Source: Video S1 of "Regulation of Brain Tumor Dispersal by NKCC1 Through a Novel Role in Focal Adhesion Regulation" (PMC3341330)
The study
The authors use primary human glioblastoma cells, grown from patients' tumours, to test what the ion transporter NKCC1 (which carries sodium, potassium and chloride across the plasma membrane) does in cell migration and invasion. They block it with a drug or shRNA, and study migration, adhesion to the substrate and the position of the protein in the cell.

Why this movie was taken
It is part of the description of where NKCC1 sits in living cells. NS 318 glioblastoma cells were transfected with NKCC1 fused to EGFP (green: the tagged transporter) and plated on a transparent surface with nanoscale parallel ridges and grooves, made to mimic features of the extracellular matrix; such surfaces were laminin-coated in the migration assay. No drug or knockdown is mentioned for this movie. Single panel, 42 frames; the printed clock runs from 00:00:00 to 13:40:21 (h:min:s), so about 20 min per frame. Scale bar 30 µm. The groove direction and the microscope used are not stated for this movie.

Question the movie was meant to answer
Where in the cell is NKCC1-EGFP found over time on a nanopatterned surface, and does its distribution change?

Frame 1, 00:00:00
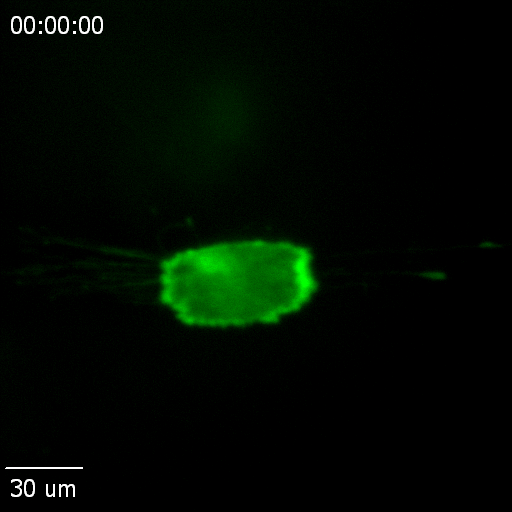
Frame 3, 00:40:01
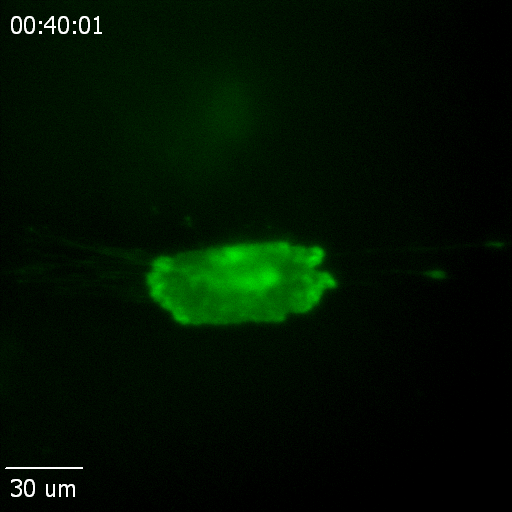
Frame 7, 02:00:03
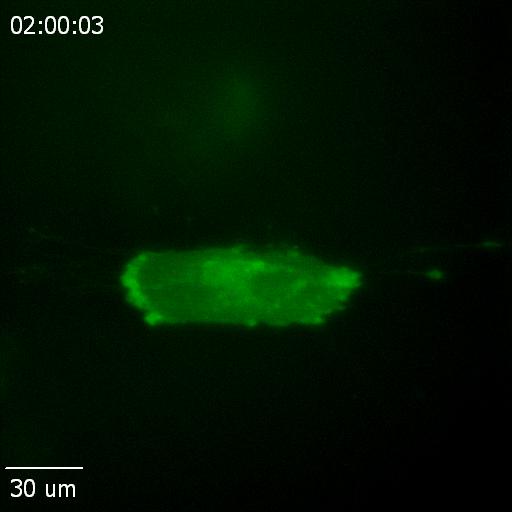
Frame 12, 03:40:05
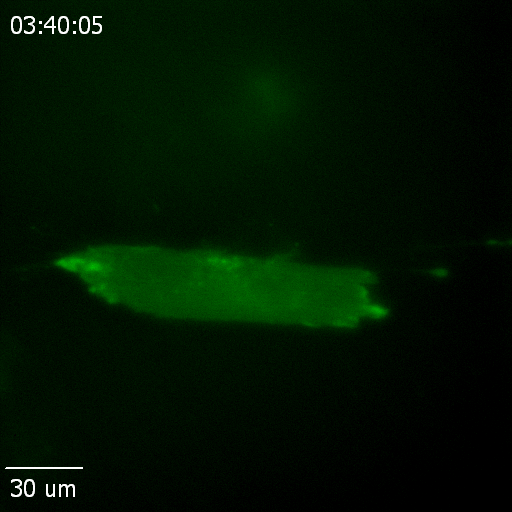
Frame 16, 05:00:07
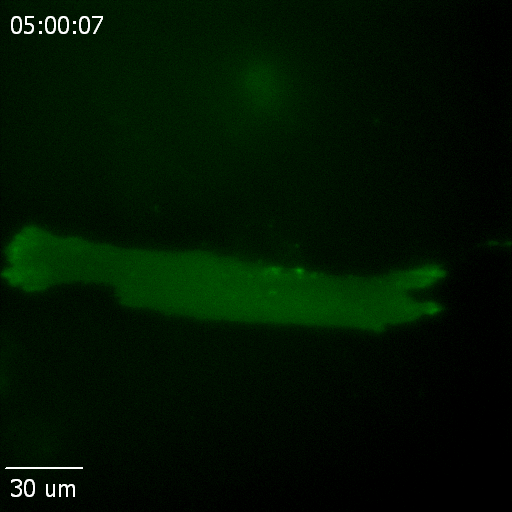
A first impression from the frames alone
A long-anchored fibre tip is overrun, brightens, and is then carried off by the cell. Seen: a labelled tip stays fixed from 00:00, is covered by a prong at 05:00, reappears when the prong withdraws, and is surrounded by the flank at about 07:20. A bright spot holds that place until about 09:20, then travels forward with the body to the field edge. Established: cells can take up retraction fibre remnants and migrasomes. Inference: the cell recovers its own shed membrane, with its NKCC1. The switch from fixed to moving is the key event because it implies loss of the anchor. An alternative the notes do not weigh is that spots moving forward along the same flank at 06:20-08:00 pile up at this site, so the bright spot may be partly or wholly new material.

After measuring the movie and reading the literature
Cell overruns its fibre tip; spot travels off
In one filmed brain tumour cell, a glowing fibre tip stays put on the surface for seven hours until the cell crawls over it, and a bright spot first seen at that place then gains brightness and moves off with the cell, probably as a mixture of the old tip and membrane arriving from behind.

First, the limits. This is one overrun tip in one cell; 0 of 2 other movies repeat it, and neither could readily have done so. The decisive tests (marking the tip, depth, an endosome marker) cannot be run here.

When the cell is first seen, labelled threads reach out on both sides. One on the right ends in a swelling that stays within a few micrometres for seven hours. A prong covers it at 05:00 and withdraws, and the swelling is still there, 2-3 µm further back. At 07:20 the flank covers it for good.

In the next three frames the spot has the strength (41, 51, 57) that the tip itself would have on that flank (44-53, sd 4-8). It looks like the same object, but 25% of the remaining flank also carries a comparable spot at 07:20, so coincidence is possible; by 07:40-08:00 none of the others is that bright. The spot moves forward about 3 µm. At 08:20 a bright flap coming from behind meets it, and the combined spot lies 7 px further back, with nothing left at the previous place. That fits merging, and it also fits replacement. By 09:00 it is 1.5-1.8 times the tip control while the cell dims, so membrane label was probably added. The reader's caution about new material was right. The spot then travels 28 µm with the body, though body tracking is noisy.

Was the tip left under the cell? In frames 31-36 the site holds 6-13 units, against 41-45 with a pasted tip and 19-23 with 40% of one; later frames (12-21) cannot exclude a small residue. Uncovered remnants stay visible, so focus and drift do not explain the loss, and no frames are repeated. The tip was moved or dispersed into surrounding membrane; these are not separated.

"Recovers its shed membrane" is too strong. The thread was visible until shortly before contact, so the tip may never have left the cell, and uptake is untested. A second right-hand tip vanished without being overrun.

The passages read in the paper do not mention the event; Fig 7B shows this movie but stops at four hours. Overrun and incorporation of anchored filopodia is known in fibroblasts (PMC4167701), and migrasomes can shrink back. What remains as new is only possible carriage of the tip in this cell. I put tip plus ruffle at 0.58 and a wholly cell-derived spot at 0.3.

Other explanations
1. Tip dispersed into the plasma membrane (before or at frame 26); the carried spot is wholly a ruffle or cluster of the cell. Probability 0.3. For: 7 px back-step and flap arrival at frame 26, brightest phase afterwards; other flank spots in frame 23 (25%); spot stays near a moving shoulder of the flank. Against: a tip-strength spot is present in frames 23-25, before the flap, when no other flank spot is that bright.
2. True uptake of a detached tip or migrasome. Probability 0.08. For: spot becomes round (about 1.1-1.5 µm fitted width in x or along its axis by frames 36-38) and lies within the outline. Against: no depth information or marker; tip tethered until about frame 14.
3. Tip stays under the cell and an unrelated spot leaves. Probability 0.03. Against: no residue in frames 31-36 with a positive control; later frames weaker. Uncovered trailing remnants persist, so bleaching or focus alone does not remove it.
4. Drift, splice or display artefact. Below 0.01.

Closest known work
Nearest: PMC4167701 (opened): filopodia adhesions stay fixed, are overrun by cycling lamellipodia, grow in beta3-integrin signal and are incorporated, or disassemble; unstable filopodia can be recycled into the lamellum. Same: anchored process overrun by a cycling edge, with brightening. Differs: integrin label, fibroblasts, minutes, and the adhesion is not carried off. Left as new: only the possible later carriage, in one cell.
PMC9950420 (opened): some migrasomes form and shrink back on retraction fibres. Differs: not overrun by the cell body.
PMC11473597 (opened), PMC9023195 (opened): reviews; detached migrasomes engulfed by other or neighbouring cells; parent-cell uptake not found in the passages read.
PMC10826056 (opened): glioblastoma retraction fibres and migrasomes; re-uptake not found in the passages read.
PMC3791455 (abstract only): macrophages lift surface-bound bacteria by advancing a lamellipodium under them; different cell and target.

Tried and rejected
Fitted volume as an identity test: unstable against the cell edge (3,500-28,800 units), replaced by pasted-tip controls on body and flank. First flank-coverage figure (30%, 8-11%) included the spot itself in frames 23-25; corrected to 25% in frame 23 and 0% in frames 24-25, with 9.5% in frame 22. Second right-hand tip as a replicate: tilts toward the cell from frame 20 and is gone between frames 21 and 22, not overrun; its fate is unknown. Left-hand fibres as replicates: covered in frames 3-16; beads cannot be followed. Body cross-correlation before frame 27: too noisy (+14, -7, -7 px), so whether spot and body started moving together is unsettled. Literature searches found no exact match; limited by wording.

